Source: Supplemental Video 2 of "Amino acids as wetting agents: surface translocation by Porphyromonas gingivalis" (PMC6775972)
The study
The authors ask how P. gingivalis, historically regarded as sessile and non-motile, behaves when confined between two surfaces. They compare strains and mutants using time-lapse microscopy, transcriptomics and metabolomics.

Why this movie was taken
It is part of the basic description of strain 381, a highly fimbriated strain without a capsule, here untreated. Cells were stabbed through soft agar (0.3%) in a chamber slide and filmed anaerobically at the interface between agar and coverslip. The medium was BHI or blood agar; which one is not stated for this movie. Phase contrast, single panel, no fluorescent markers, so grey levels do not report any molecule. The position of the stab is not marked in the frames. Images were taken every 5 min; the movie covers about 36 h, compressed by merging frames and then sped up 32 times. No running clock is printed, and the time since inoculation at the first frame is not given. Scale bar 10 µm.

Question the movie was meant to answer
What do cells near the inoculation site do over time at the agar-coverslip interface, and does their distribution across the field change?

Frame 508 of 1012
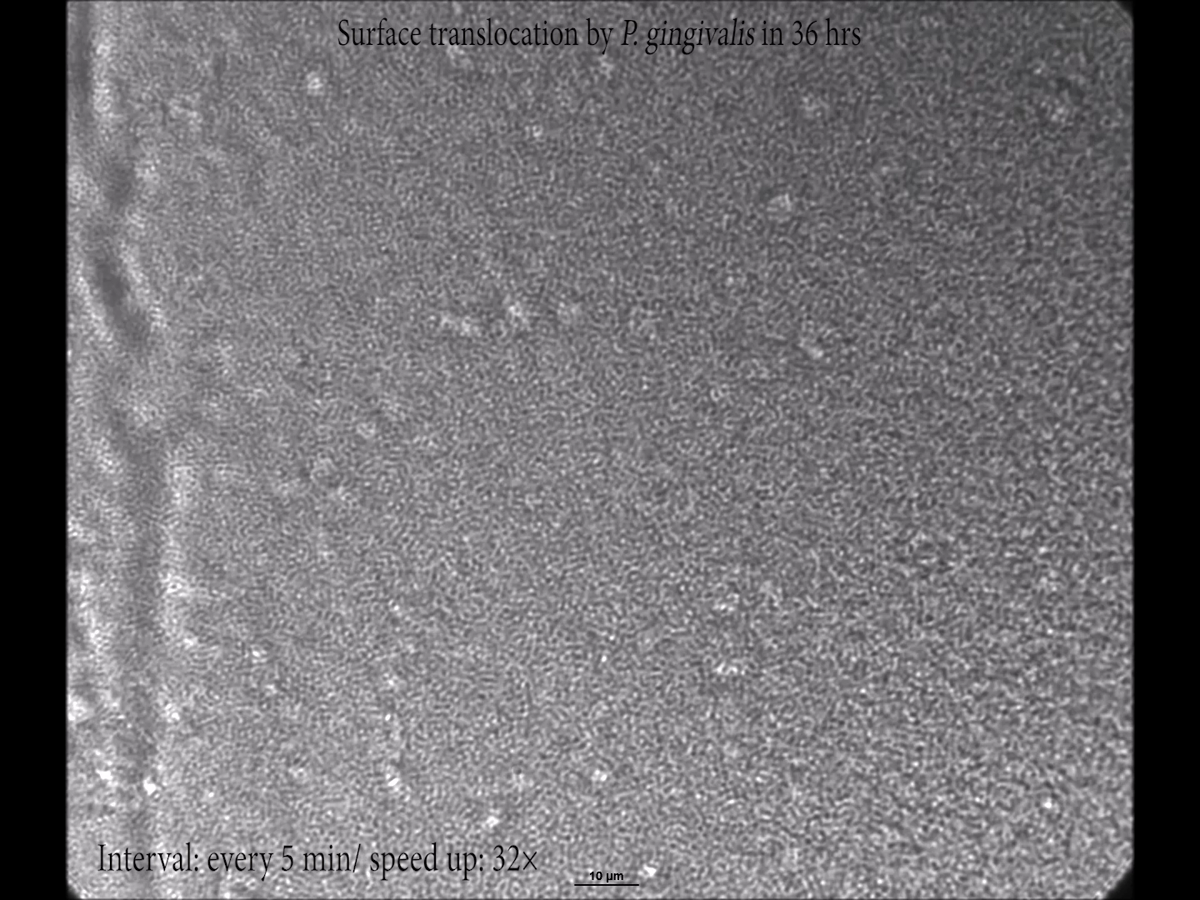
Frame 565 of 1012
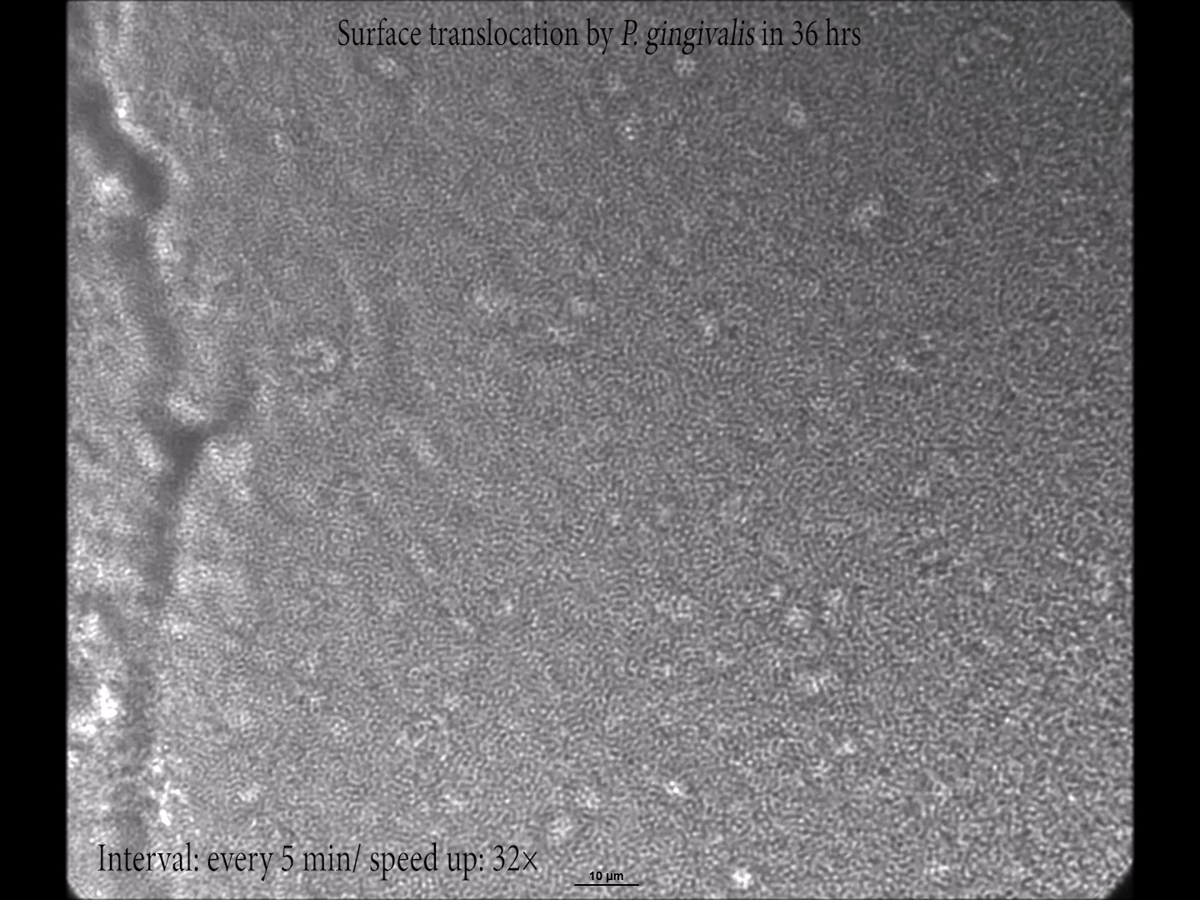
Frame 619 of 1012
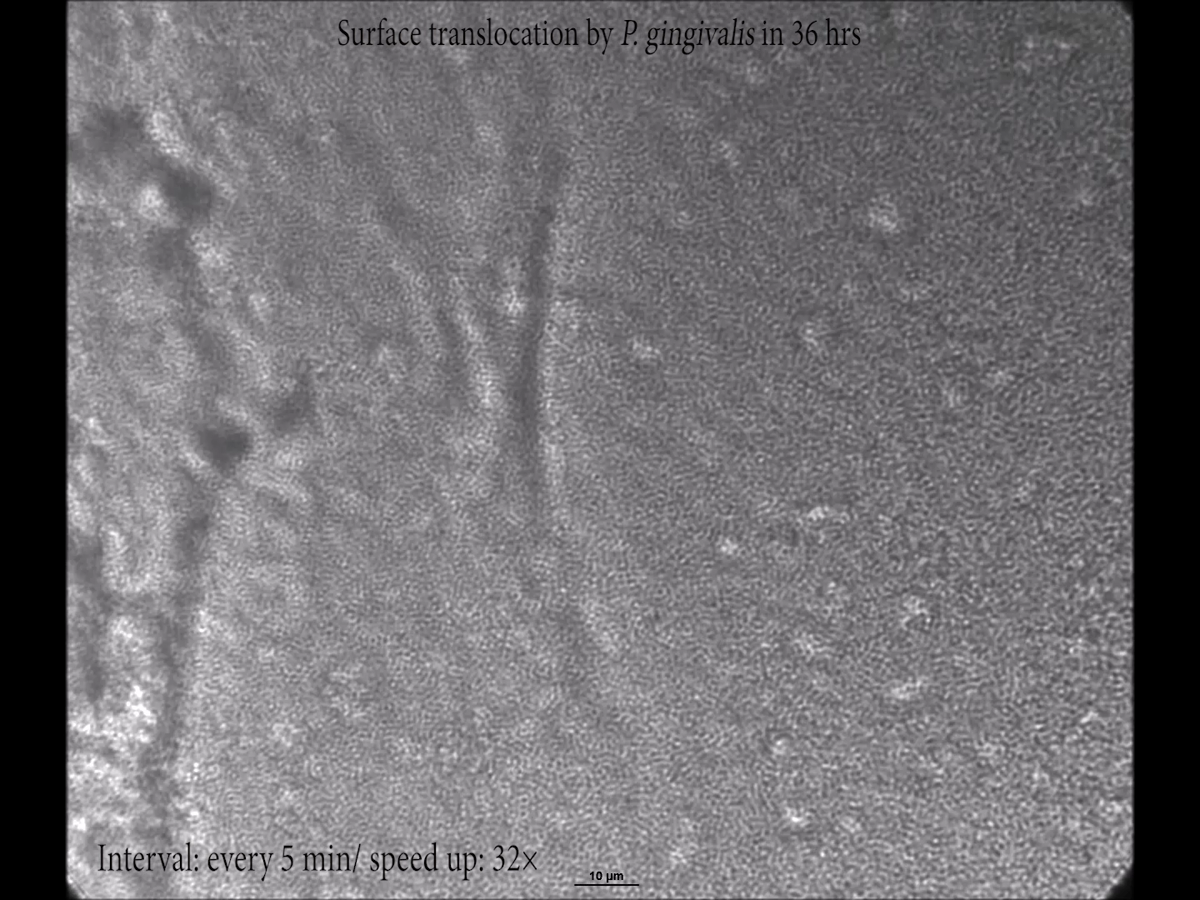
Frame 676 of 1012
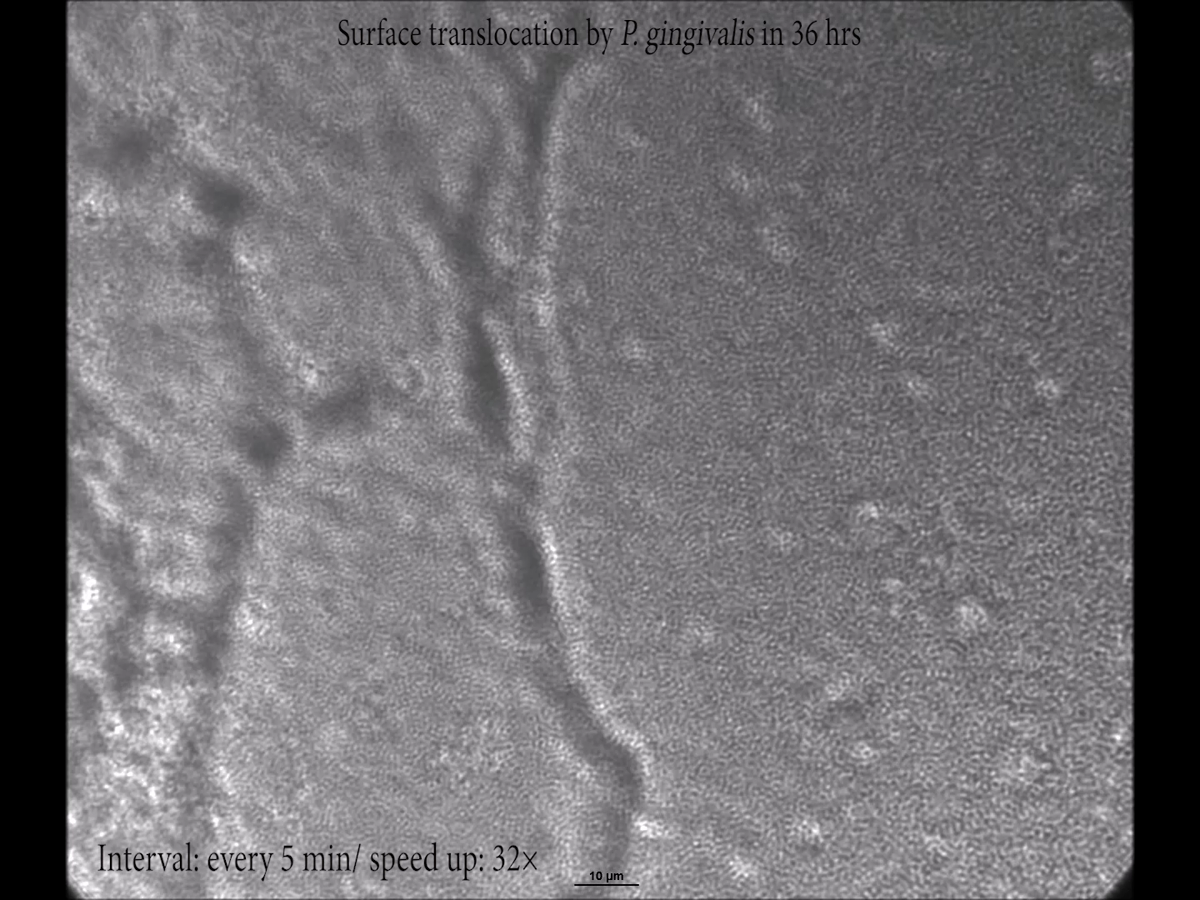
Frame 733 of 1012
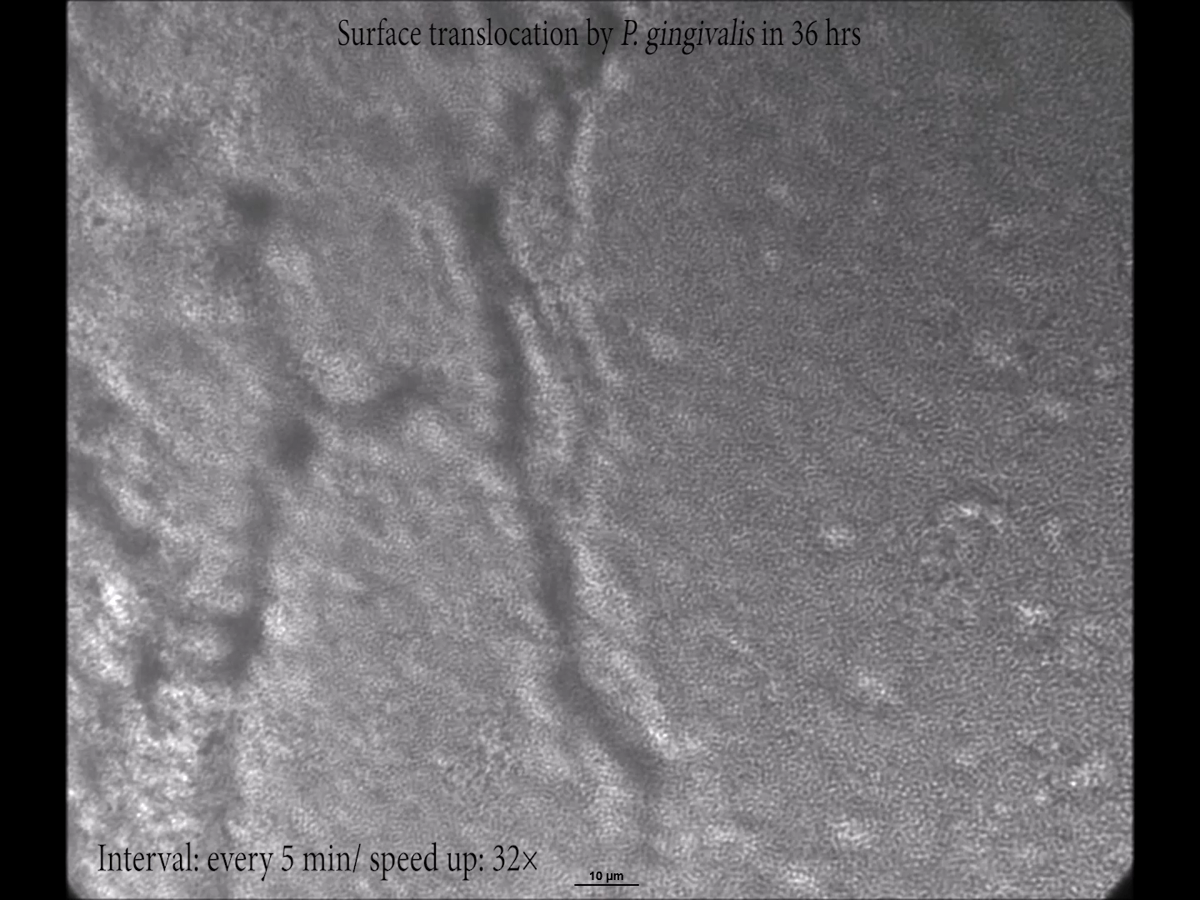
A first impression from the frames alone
Furrows arise one after another farther from the source, like a wrinkling front following colonization. Seen: the first furrow is near the source by frame 508, a second about 70 µm inside by frame 619, and a third set near the far limit by frame 790. Most run roughly parallel to the old front. Later ones arise where packed cells had been smooth, and faint curved bands at frame 565 precede the interior crease. Inference: the sheet may reach a critical compression, thickness or cohesion progressively outward, with preferred fold spacing. Three fold sets are too few to prove a wavelength. Agar cracking or tearing remains possible.

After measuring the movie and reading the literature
A crowded bacterial sheet creases progressively farther outward
In one movie, a packed sheet of mouth bacteria between glass and soft agar develops dark creases in three places, each farther from the source and later than the last, and around one of them the sheet drew together while the crease deepened, which suggests folding but does not prove it.

The tests that would decide between folding and cracking (height stacks, beads in the agar, a cell-free control) cannot be run on this material, so the cause below is inferred.

Once Porphyromonas gingivalis 381 has filled the gap between coverslip and soft agar, the sheet does not simply sit and thicken. It is carried outward and creases. The movie contains only 18 distinct images, and its real time scale is uncertain because legend, title and Fig. 1 caption disagree.

The reader's sequence is there. A furrow appears beside the source at image 507, a second in mid-field at 619 after faint bands at 563, and a third pair near the far edge at 789. All three sets creased in the order in which their sites were colonized, eight or nine images after cells arrived and four to six after packing peaked. Texture spacing was about 8 px at each onset, but other places reached it without creasing. Age, packing and thickness cannot be separated.

Fold or crack? I tracked texture and bright spots against a mismatched-image null. As furrow 2 deepened (619 to 677), its left flank moved out 30 px, a spot just beyond it moved back 8 px, and a farther spot moved out 72 px, so the strip holding the furrow lost about 6 µm. That favours folding. It is one of four furrow pieces, in one row band and one step. Outward motion also slows upstream of lower furrow 3.

Several measurements go the other way. There was no shortening in the step when furrow 2 first appeared. The sheet later stretched beside furrow 2 and beside lower furrow 3. Upper furrow 3 widened, lost texture and had weakly diverging flanks. Furrow 1 lies at the edge and is untestable. Interiors are darker than cell-free background, so they are not plain bare gaps, but a groove in agar could also look dark. Compressive creasing remains best supported, at about 0.6; tearing or agar damage stays open.

No other movie opened follows a mature parent-strain sheet for hours, so repeatability is untested. A preferred wavelength is not supported by spacings of about 50 and 67 µm.

The paper prints stills with such bands in Fig. 1 frame 2c-d but, in the text read, describes only outward spreading. The nearest paper opened shows growth-driven buckling-delamination in confined P. aeruginosa biofilms, with wrinkles joining into a network. What is left as new is the species and setting, and the delayed outward order, in a single field.

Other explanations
1. Tearing of the sheet or cracking of agar (about 0.25). For: branching lines; widening, low-texture upper furrow 3 with weakly diverging flanks; no shortening when furrow 2 appears; late stretching beside furrows. Against: convergence of 38 px over 145 px around furrow 2 as it deepens; interiors 18-40% darker than bare field and with some residual texture, although refraction at an agar groove could darken them. An initial crack later squeezed is compatible with the data.
2. Pile-up or multilayer ridge without a true fold (about 0.12). For: predicts convergence and dark blur. Against: narrow, connected lines with bright rims. Phase contrast cannot separate it from buckling; it also counts as compressive.
3. Focus drift, stage drift or splice (about 0.03). Focus does vary, but displacement is position-dependent and of opposite sign within one image pair, and creases persist for 4-9 images.
4. Chance order. Three sets in order is weak evidence by number alone; not excluded.

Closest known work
PMC9208754 (opened in passages) is nearest: P. aeruginosa biofilms in microfluidic channels, phase contrast plus confocal; growth in a confined space gives compressive stress and buckling-delamination; isolated wrinkles connect into a network of hollow channels. Same: confined film, dark wrinkles that join. Differs: species, flow, PDMS, no agar; that study tested height and growth arrest, which is missing here. Left as new: the species and agar-glass setting, and the outward order with a delay behind colonization, in one field with three sets.
PMC6453567 (abstract only): V. cholerae biofilm wrinkling and delamination.
PMC8579398 (abstract only): E. coli biofilms on hydrogels, delaminated buckles.
PMC8157956 (abstract only): V. cholerae pellicles, fractal wrinkling.
PMC7847538, PMC9505793 (openings only): P. gingivalis translocation; no creasing in the openings shown. One search for P. gingivalis wrinkles found no report.

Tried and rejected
Ridge-filter segmentation: picked up cell texture everywhere, unusable. Row-profile peaks: mixed texture and furrows, so only furrows also visible by eye were used. Patch matching before image 563: almost no displacement above null in packed texture, so prior compression is not measured. Texture wavelength as threshold: also reached where no furrow forms; confounded by age and focus. Preferred spacing: too few sets. Convergence as a general rule for furrows: rejected, since it holds two-sided for 1 of 4 pieces only and stretching appears beside others. Rigid stage shift: rejected by opposite motions within one image pair.

